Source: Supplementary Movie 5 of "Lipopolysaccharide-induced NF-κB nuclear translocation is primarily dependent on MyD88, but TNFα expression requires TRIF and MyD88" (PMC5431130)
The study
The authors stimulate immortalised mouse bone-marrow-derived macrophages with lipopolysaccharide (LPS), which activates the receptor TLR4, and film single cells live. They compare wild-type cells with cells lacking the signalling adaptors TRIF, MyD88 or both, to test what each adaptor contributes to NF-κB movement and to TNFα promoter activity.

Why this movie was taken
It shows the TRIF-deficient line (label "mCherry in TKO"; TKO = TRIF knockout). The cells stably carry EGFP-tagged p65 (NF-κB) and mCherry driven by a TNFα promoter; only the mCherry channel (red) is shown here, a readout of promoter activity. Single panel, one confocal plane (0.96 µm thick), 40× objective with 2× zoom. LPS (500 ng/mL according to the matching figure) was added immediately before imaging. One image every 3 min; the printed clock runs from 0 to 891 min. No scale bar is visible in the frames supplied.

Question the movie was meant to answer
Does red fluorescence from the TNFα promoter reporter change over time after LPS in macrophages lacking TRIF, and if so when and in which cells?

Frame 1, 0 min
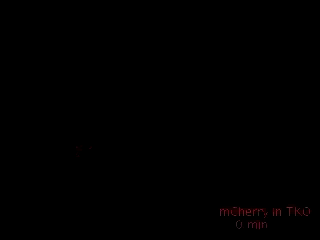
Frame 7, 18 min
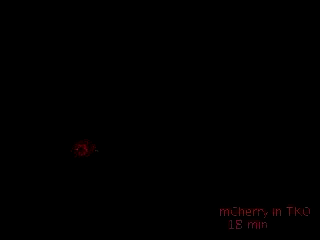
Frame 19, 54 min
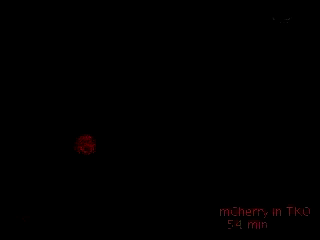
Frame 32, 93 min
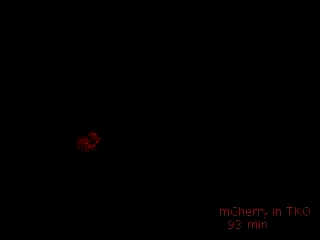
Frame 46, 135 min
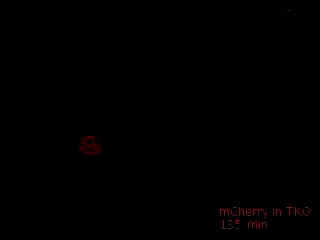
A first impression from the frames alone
Without TRIF, the TNFα reporter appears as rare, staggered, finite pulses after a common early p65 wave. In the frames, one cell is positive early and fades by about 336 min. The near-edge cell holds a plateau and fades after about 510 min, the resident cell rises strongly at 480-519 min, and the mid-field cell peaks at about 580-625 min. The matching p65 recording, as reported in the notes, has p65 entering by about 18 min and leaving by about 75 min in every cell that could be followed. The clearest new reporter gains therefore come hours after the input and are not shared. MyD88 may leave the promoter in a rarely permissive state that fires stochastically, or a secondary signal such as autocrine TNF may trigger cells one by one. A wild-type field was brighter, which suggests TRIF raises the chance or size of the output, but display settings may differ.

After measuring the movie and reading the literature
Reporter cells light up at different times
In one film of macrophages lacking TRIF, four of seven followed cell lineages show a faint TNF-reporter signal at different times, but seven of nine wild-type cells are staggered too, the display hides dim signal, and no cause was tested.

What could not be tested comes first: there are no raw unclipped data, no unstimulated TRIF-deficient cells, no TNF blockade and no second TRIF-deficient reporter film. The mechanisms proposed by the reader are therefore untested.

The reader saw TRIF-deficient macrophages switch on a TNFα reporter one at a time, hours after a shared p65 wave. Outlining cells in the matching p65 movie, I find 4 of 7 lineages lit. One is faintly red from the first frame and fades by about 300 min, before it divides. One walks in at the border and is on from 207 to 615 min. A resident is on from 354 min to the end. One daughter of a mid-field division is on from 519 to 729 min. Only the last two are late gains in cells wholly in view. Thus the staggering is confirmed, while 'rare' and 'finite in all' are not. The first cell's early brightening coincides with rising bright-field light and EGFP, so it is partly instrumental.

Wild-type macrophages scored identically are staggered too: 7 of 9 cells, at 0, 84, 117, 153, 168, 303 and 342 min, five fading later. Staggering is not a signature of TRIF loss. The wild-type cells are brighter and may be earlier, but three TKO onsets after time zero cannot show a delay.

The display clips dim signal. Raising the cut-off moves TKO onsets by up to 84 min and deletes the mid-field event, but it leaves the order unchanged and moves most wild-type onsets little. Clipping therefore exaggerates weak cells and shortens durations; it does not by itself create the staggering. Whether all cells rise together below the cut-off is not testable here.

Measurements on both sides: the resident's red rises over threefold while EGFP rises 10%, which favours real reporter gain. It also rounds up, and p65 fills its nucleus only after the red rise, which speaks against late p65 as trigger. The lit mid-field daughter gains about 11% EGFP while its dark sister loses signal, so focus may contribute. The other sister pair is equally dark.

The paper already reports normal p65 with weak, uneven TKO output (1.2 ± 0.4-fold, one cell near 3.8), shows TKO cells red at time zero, plots to 450 min and excludes dividing cells. Figures 2 and 4 were read only as legends. Late gains and sister contrast were not found there or in limited searches.

Conclusion: ordinary cell-to-cell variation in a weak reporter, exaggerated by display (about 65%), with an artefact-dominated account next (about 20%).

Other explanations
1. MyD88-only permissive promoter firing stochastically, TRIF setting the chance (about 8%). Untested. For: asynchronous gains; one sister pair unequal. Against: wild-type also staggered; 4 of 7 against 7 of 9 lit is not a clear difference in chance; the other sister pair (first+ daughters) is equally dark.

2. Secondary signal such as autocrine TNF (about 7%). Untested. For: late gains; late diffuse p65 in the resident. Against: its visible nuclear filling (frames 186-209) follows its red rise (frames 166-174), and rounding may have changed the optical section. The authors raise autocrine/paracrine TNF and doubt it here.

3. Focus, shape or start-up artefact as the main cause (about 20%). For: common start-up climb; the near-edge cell enters from the border and its EGFP falls 72>46 with its fade; first+ EGFP falls about 18% in its fade; the resident rounds up; the lit mid-field daughter's EGFP rises about 11% while its dark sister's falls (62>55) and the sister is smaller. Against: red changes are far larger than EGFP changes, although clipping magnifies small ones, so this is not decisive.

4. Bleaching may add to fades but cannot give new gains. Not separable.

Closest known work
Nearest: PMC5431130 (source, opened). Same cells; weak, uneven TKO reporter output despite normal p65. Left as new: onset times by cell, gains after 450 min in 2 of 7 lineages, and one unequal sister pair of two.
PMC13307960 (passages opened): clonal iBMDM; TNFα among heritable variable genes, yet lipid A induces TNFα in nearly all cells. No TRIF knockout or live promoter reporter in the passages read.
PMC9998924 (passages opened): single macrophages in droplets, all secrete TNFα after LPS, about 10% IL-10. No TRIF loss or live onset times in the passages read.
PMC8249620 (abstract opening only): single-cell TNF mRNA counts in THP-1.
Searches match titles and abstracts and did not retrieve the reporter's original paper (ref. 31), so absence is weak evidence.

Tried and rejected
Repeated frames: none. Background or codec flicker as source: background lit fraction essentially zero. Division diluting the first+ signal: the fade ends by about 300 min, division is at about 405-423. Late p65 re-entry as the resident's trigger: visible nuclear filling follows the rise. The cut-off as sole cause of the staggering: rejected, onset order survives raising it in both genotypes. A delay caused by TRIF loss: not claimed, only three TKO onsets after time zero, one in a cell that walked in. Limits: fragmented tracks (wild-type cells joined by position; fragment restarts at 459, 615, 648 min not counted), noisy core/rim p65 score, and a check uses fixed discs, so its onsets differ slightly from a check's.

